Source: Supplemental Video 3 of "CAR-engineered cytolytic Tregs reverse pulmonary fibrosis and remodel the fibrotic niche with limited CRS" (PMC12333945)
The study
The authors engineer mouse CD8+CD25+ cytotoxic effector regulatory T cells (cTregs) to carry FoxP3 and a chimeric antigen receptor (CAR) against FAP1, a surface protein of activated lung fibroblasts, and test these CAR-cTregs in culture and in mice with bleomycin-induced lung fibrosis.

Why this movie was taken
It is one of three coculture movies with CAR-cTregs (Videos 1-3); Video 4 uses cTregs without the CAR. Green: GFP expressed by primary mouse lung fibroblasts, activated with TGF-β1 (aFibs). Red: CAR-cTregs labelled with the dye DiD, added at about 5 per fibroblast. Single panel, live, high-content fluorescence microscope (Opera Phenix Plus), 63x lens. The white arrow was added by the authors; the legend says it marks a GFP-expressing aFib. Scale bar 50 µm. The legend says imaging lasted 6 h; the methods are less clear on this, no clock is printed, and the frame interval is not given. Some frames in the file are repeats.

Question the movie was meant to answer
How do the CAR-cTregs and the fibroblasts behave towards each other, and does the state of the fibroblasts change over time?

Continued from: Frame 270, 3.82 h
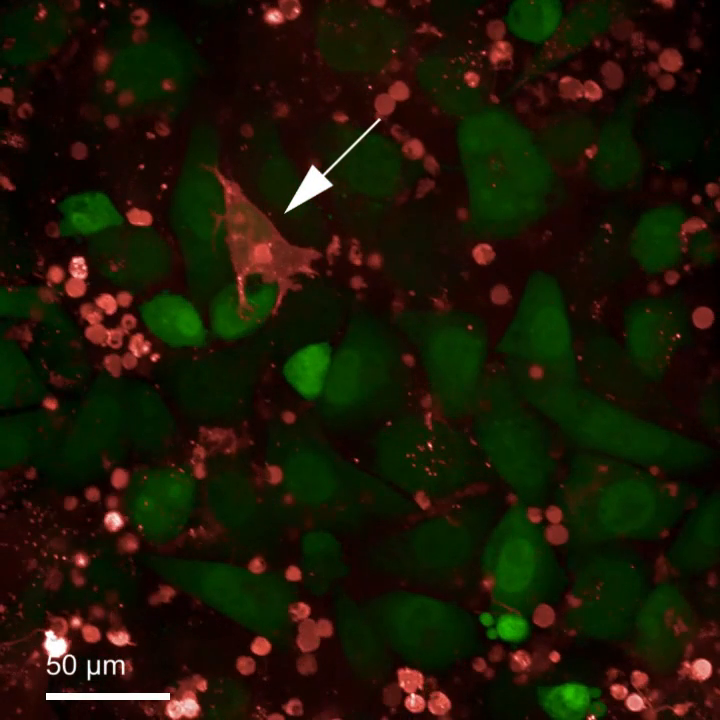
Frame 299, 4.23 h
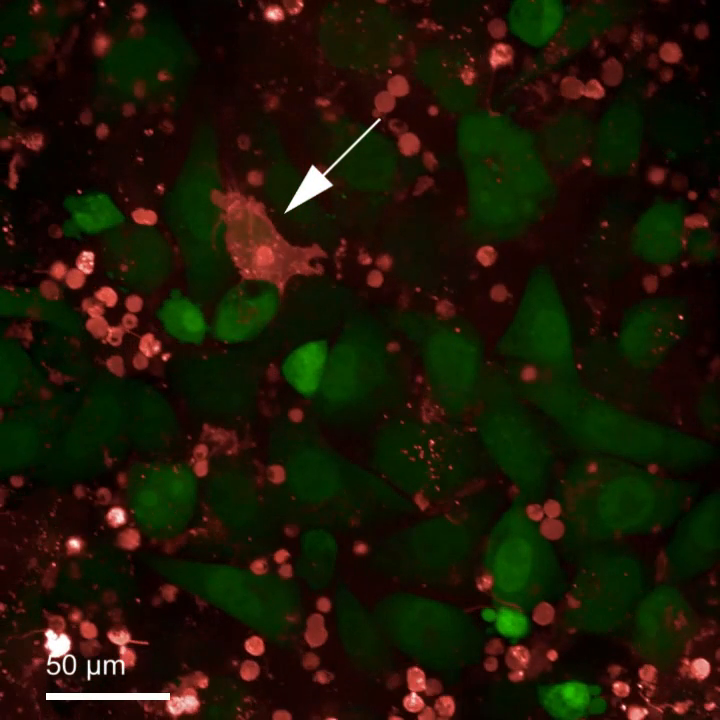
The DiD-filled cell is now letting go of its outlying attachments. Its long upper strand withdraws first, leaving a blunt, frilled end with a rounded lobe about 5 µm across, the first bleb-like shape on this cell. The lower prongs then slip off the neighbouring GFP-positive fibroblast, the left one before the right. That neighbour keeps its shape and GFP, with only a small dark notch where the two cells meet, so it shows no sign of injury. Loss of adhesion under continued actomyosin tension would explain this order. The flat body does not fragment, and the bright central disc, the CAR-cTreg that settled here before the dye appeared, stays put.

The wedge beside the lasting CAR-cTreg cluster now shrinks faster, from about 27 to 21 µm long and by a third in area, and develops a ragged edge, while the compact bright fibroblast above the cluster also frays. Delayed injury is possible, as is ordinary retraction. The wedge's GFP per area stays constant, which argues against lysis. Most other fibroblasts stay spread, and the lower-edge dying bodies keep their GFP.

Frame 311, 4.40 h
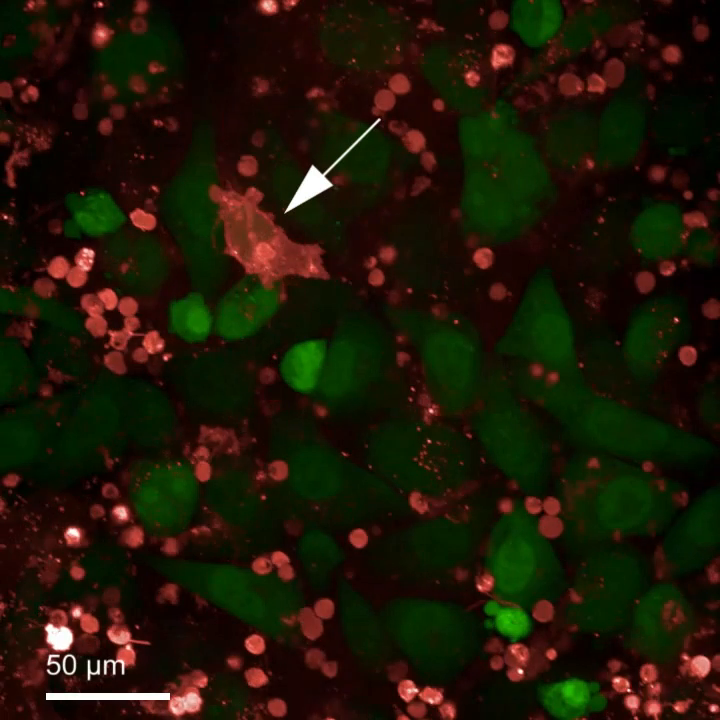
The DiD-filled cell is still remodelling its edge, and not only by retracting. Its forked side process fills in between the prongs over two steps, becoming a broad triangle with a finely frayed tip where a small DiD-bright spot collects. That is compatible with renewed actin-driven spreading, which would mean the cell is still alive, although passive slackening of detached membrane could look similar. Meanwhile its frilled upper end carries two rounded, stalked knobs, one of them new. These may be blebs, pushed out by cortical tension in living or dying cells, or beads left by withdrawing retraction fibres. The bright central disc stays on the body, and nothing visibly breaks away. The cell's overall footprint is steady.

The shrunken wedge shrinks little further. It becomes angular around a bright core, probably its nucleus, and shifts a few micrometres away from the CAR-cTreg cluster, so it is still attached or being pulled, and its retained GFP argues against lysis. The two dying bodies at the lower edge keep their blebs and GFP, and most other fibroblasts remain spread.

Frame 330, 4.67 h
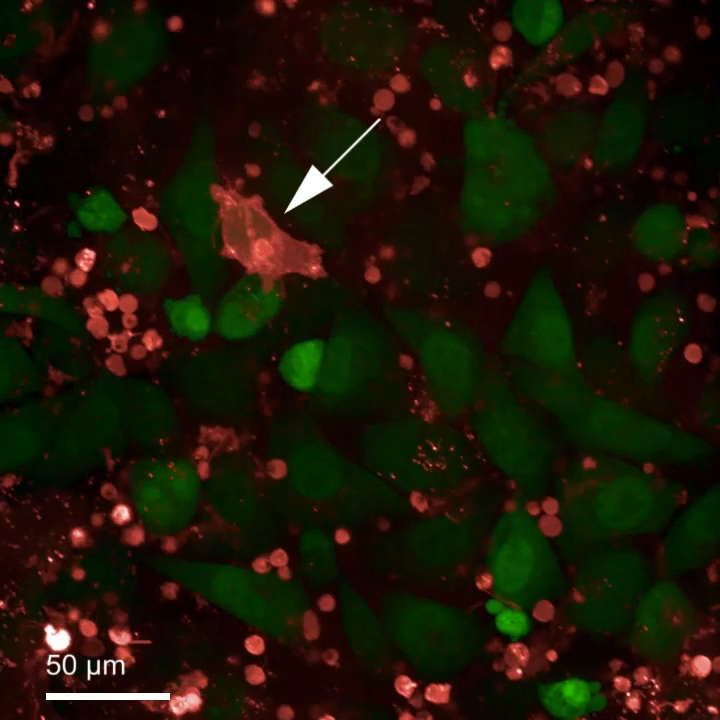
The DiD-filled cell has largely stopped shrinking: its footprint holds at about 1,200 µm² while its edge keeps remodelling. In this step the rounded knobs on its upper end shorten but remain, and the frayed side process becomes blunter. Knobs that last across steps without detaching fit slow blebbing or retraction remnants better than the start of fragmentation, and the side process has not kept spreading, which weakens the case for renewed protrusion. DiD still strengthens slightly, the bright disc persists, and the short lower process still touches the neighbouring fibroblast.

Contraction also occurs in a fibroblast without heavy DiD: the big cell beyond the arrow withdraws its upper end, leaving a thin GFP-positive thread, probably a retraction fibre. Retraction therefore need not follow dye transfer.

The wedge beside the CAR-cTreg cluster regains a pointed corner around its bright core, so it still has some attachment. CAR-cTregs elsewhere remain mobile: a pair against the long lower-left fibroblast separates and one elongates, while that fibroblast stays intact. The upper dying body at the lower edge loses some blebs but keeps its GFP.

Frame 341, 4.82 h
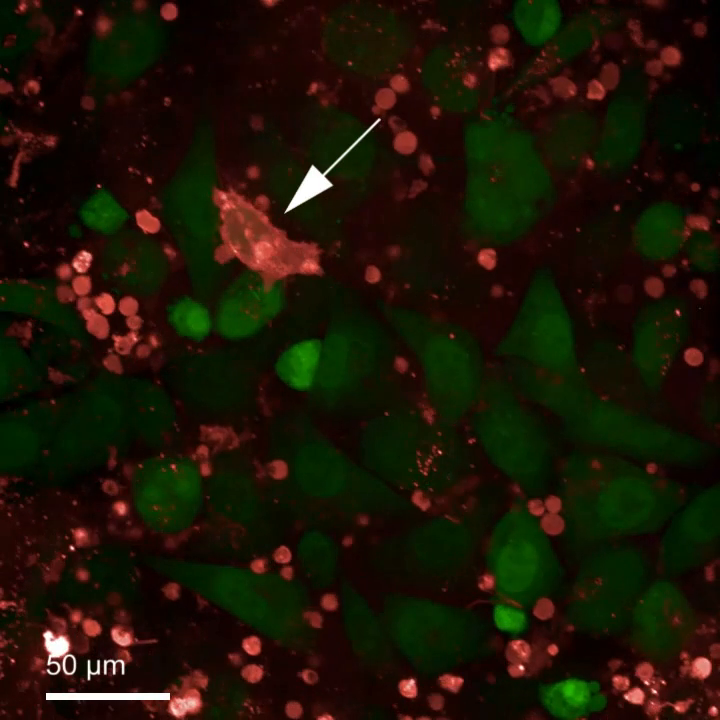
The DiD-filled cell changes shape without shrinking. A rounded lobe about 8 µm across grows out of its left margin and persists. It has the same DiD level as the cell body and joins it directly, so it is more likely a bleb or blunt protrusion of this cell than an arriving CAR-cTreg. Its upper end narrows toward a point, and the left margin loses most of its fine spikes. A bleb this large and slow would fit weakened attachment between membrane and cortex, in a stressed or an early dying cell. It neither fragments nor visibly sheds GFP or DiD, so death remains unproven.

The wedge loses the corner it had regained and rounds up, while the neighbouring CAR-cTreg cluster loosens into a chain; its hold on the substrate is probably weak, yet its GFP level is retained. By contrast, the frayed bright fibroblast above the cluster smooths its edge, so that fraying was not the start of collapse.

The big fibroblast beyond the arrow stays broad while its retraction thread becomes scattered GFP specks, probably beading or breakage. At the lower edge, the upper dying body loses its remaining obvious side bleb but keeps its GFP, so what remains looks sealed.

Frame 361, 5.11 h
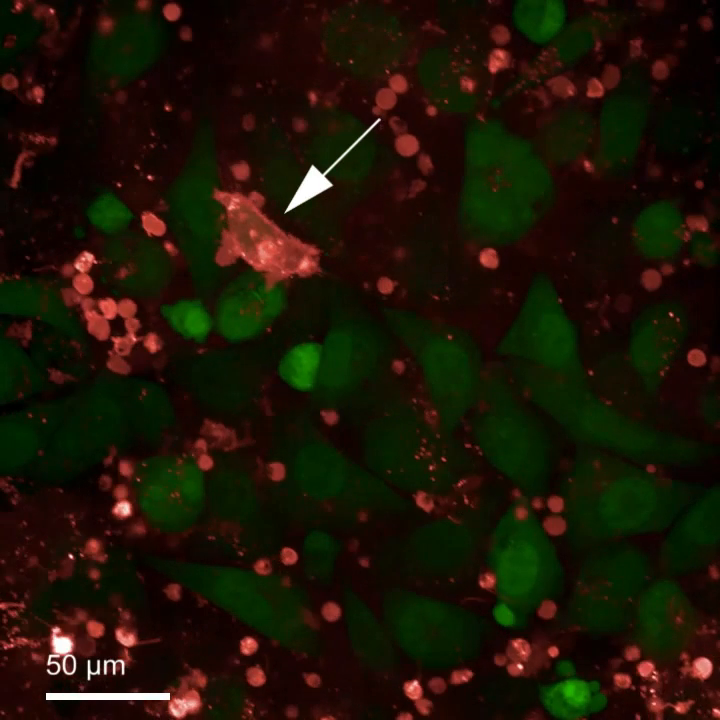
The two dying bodies at the lower edge are now diverging. The upper one shrinks from about 13 to 8 µm, all in the last step, and what remains is somewhat dimmer but still brighter than the fibroblasts around it. Loss of a fragment, compaction or rolling out of focus fits better than an open membrane, which should empty the remnant. The lower body regains small GFP-filled blebs, one above its margin, so its fragments remain largely sealed.

The DiD-filled cell keeps its spread body, and the rounded lobe on its left margin enlarges slightly while fine spikes persist at its side process. The DiD-bright spot near that process grows until it rivals the central disc, perhaps dye-rich membrane collecting there. A lasting lobe would fit high cortical tension or early death, but the cell still does not break up.

The wedge grows back a pointed corner, so its rounding was again reversible. Near the lower edge, one CAR-cTreg leaves its trio and moves about 6 µm onto the tip of an intact fibroblast, showing that T cells still change contacts, with no visible injury yet.

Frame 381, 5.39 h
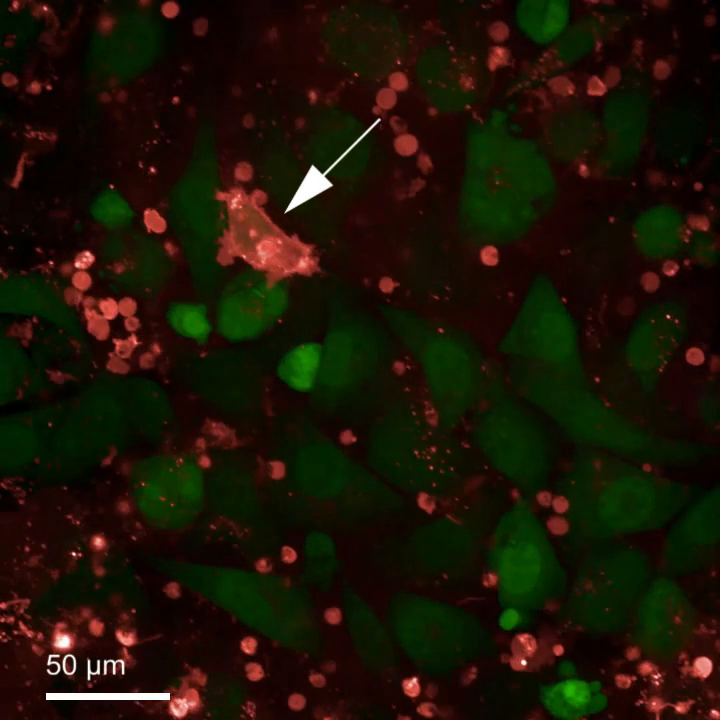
CAR-cTregs are letting go of intact fibroblasts. In one step, the small row along the lower-left rounded fibroblast is lost or lifts out of focus, leaving a blurred T cell. That fibroblast keeps its shape, GFP and DiD specks, so this contact ended without visible killing. Near the lower edge, the T cell on the intact fibroblast's tip is gone and two again sit close together nearby. It probably moved back, making a brief scan more likely than a lasting CAR synapse.

The big fibroblast beyond the arrow changes most: its upper end becomes a blunt lobe with small GFP-filled knobs, and its side acquires a notch. Blebbing or beaded retraction remnants would fit. Its body stays broad and GFP-positive, with no CAR-cTreg visible at that end, so contact killing is not indicated.

The DiD-filled cell becomes finely spiked again without breaking up, and the wedge loses its corner once more. Both lower-edge dying bodies retain intense GFP.

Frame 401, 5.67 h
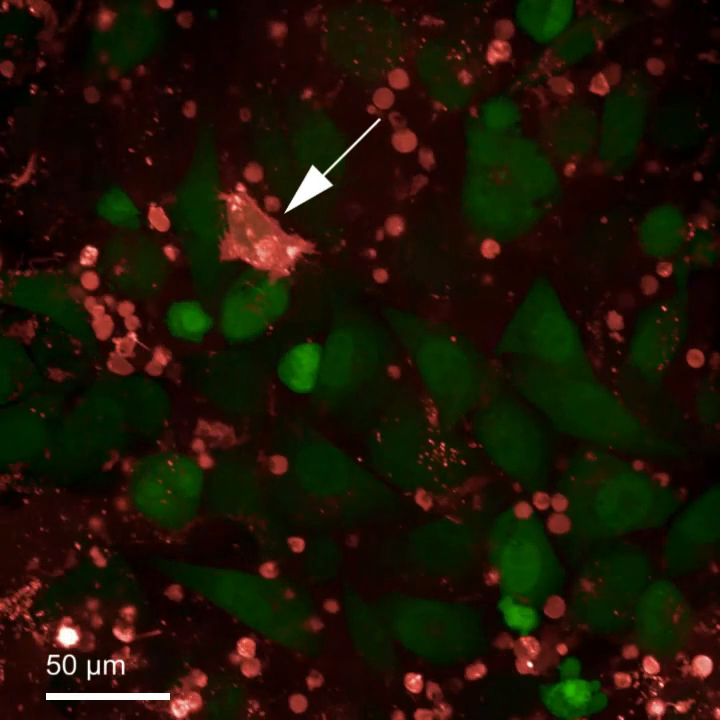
The upper dying body at the lower edge is not simply wasting away. It goes from an 8 µm sphere to a lobed, blebbing body about 15 µm across in the first step and stays intensely GFP-filled, so its earlier shrinkage was probably rolling, a focus change or bleb retraction rather than lasting loss of material.

The big fibroblast beyond the arrow resolves its knobbed upper end into one smooth, GFP-filled lobe joined by a short neck. A large bleb or a retracting process would fit, and the body stays broad. A small, compact GFP-positive body above the long lower-left fibroblast almost vanishes in the last step; lysis, detachment or defocus would look alike, and no CAR-cTreg visibly attacks it.

The DiD-filled cell smooths its left margin into a spiky triangle, still without breaking up. DiD specks over the central fibroblast cluster tightly again, consistent with perinuclear endosomes. At the right, a DiD-speckled fibroblast extends a thin process, showing it still remodels its edge despite carrying T-cell dye.

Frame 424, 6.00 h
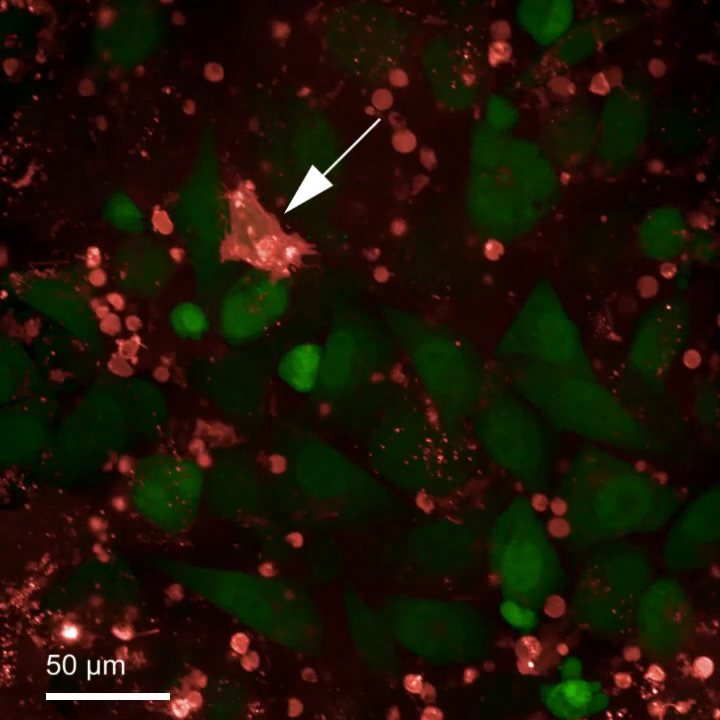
The DiD-filled cell ends the movie still spread, with a frayed side process, its bright disc and an equally bright DiD patch near that process, and it has not fragmented. Two round CAR-cTreg-sized bodies near its upper end leave or go out of focus in one step without any collapse, so its retraction may be altered adhesion or slow injury; viability is unresolved.

CAR-cTreg contacts keep turning over. The cluster beside the wedge loosens, and the wedge rounds up and shrinks by another quarter, to about 15 µm across, though its GFP level stays constant. One T cell leaves the group at the intact fibroblast's tip. At the right, an irregular T cell is replaced by DiD specks, perhaps T-cell breakup or membrane left behind. Specks also increase over a fibroblast near the top and scatter again over the central one, so tight perinuclear clustering was not lasting.

The upper dying body becomes a smooth oval, still brighter than the fibroblasts around it. Over six hours most fibroblasts survive, death is sparse, and GFP and shape cannot show whether activation has reversed.

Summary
TGF-β1-activated fibroblasts spread, adhere and pull on their matrix. CAR-cTregs touching FAP1 could, in principle, kill them, quiet them or merely scan them. Here most fibroblasts stayed attached, kept GFP and reshaped over the assumed 6 h. One large lower-left fibroblast lost about five sixths of its GFP by 0.43 h while its neighbour stayed constant, which best fits a leaking membrane. Other very bright cells dimmed more gradually, possibly by flattening or bleaching; bright GFP area also halves this early in Video 4, without the CAR. A second fibroblast contracted, blebbed and fragmented between 0.43 and 0.99 h; pieces vanished by 1.28 h, but some reappeared at the same spot until about 2.3 h. Two dying bodies near the lower edge lost most of their GFP by about 2.4 h, yet GFP-filled remnants persisted to the end.

CAR-cTregs clustered beside some fibroblasts for hours and left others. Below the arrow tip, one settled by 1.42 h; a weakly GFP-positive fibroblast there then gained a DiD haze from 2.13 h and was labelled throughout by 2.85 h. It retracted until about 4 h, then held its footprint, growing knobs and lobes without fragmenting. The wedge beside a lasting CAR-cTreg cluster shrank steadily from about 2.4 h, from roughly 550 to 145 µm², with unchanged GFP per area.

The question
The movie answers this partly. CAR-cTregs make both persistent and brief contacts with fibroblasts (clusters at 1.84-6.00 h; turnover at 5.11-6.00 h), and their DiD appears on or in some of them. Fibroblasts change shape and adhesion, but few die, so rapid general killing is not seen. The fibroblast below the arrow tip most clearly changes state: it acquires DiD after a CAR-cTreg settles, then contracts. Whether it is dying, altered or deactivated is unresolved, because GFP and shape do not report activation, FAP1 or viability. Arrowed cells in Videos 1 and 2 also become diffusely labelled, so the authors probably mean this change. It is not strictly CAR-dependent: in Video 4 a GFP-positive fibroblast at the field edge also gains diffuse DiD, and another cell body blebs. With one control field, a difference in frequency cannot be judged.

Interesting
1. One fibroblast becomes labelled by DiD throughout its spread body, first sparing the nucleus (2.13-3.39 h), beside a T cell that arrived earlier and stayed. This could be membrane exchange, which CAR T cells can make in both directions [PMC10652537], fusion, or dye entering a dying cell; related dyes transfer to unlabelled cells and mark dead ones [PMC10353338]. I am confident of the labelling and the order, not of the route. Test it with a genetically encoded T-cell membrane marker, a viability dye, FAP1-null fibroblasts and more CAR-less fields.

2. Fibroblasts carry DiD specks for hours while keeping GFP; speck density over GFP-positive areas rises about 2.5-fold here, with no clear net rise in Video 4. T-cell vesicles or debris may be taken up, perhaps delivering signals; confidence is low to moderate, since surface attachment looks similar and each condition has few fields. Use z-stacks, an endosome marker, uptake inhibitors and T-cell-conditioned medium.

3. The large lower-left fibroblast empties of GFP within about 25 minutes with CAR-cTregs at its edge, the strongest candidate for lytic injury, whereas the wedge contracts over hours beside a T-cell cluster without dimming. Two modes of injury are possible, but confidence in a T-cell cause is low for both: the first fades from the opening frames, and the cluster may be T cells sticking to each other. Test with a membrane-impermeant dye, calcium and caspase reporters, and α-SMA staining.

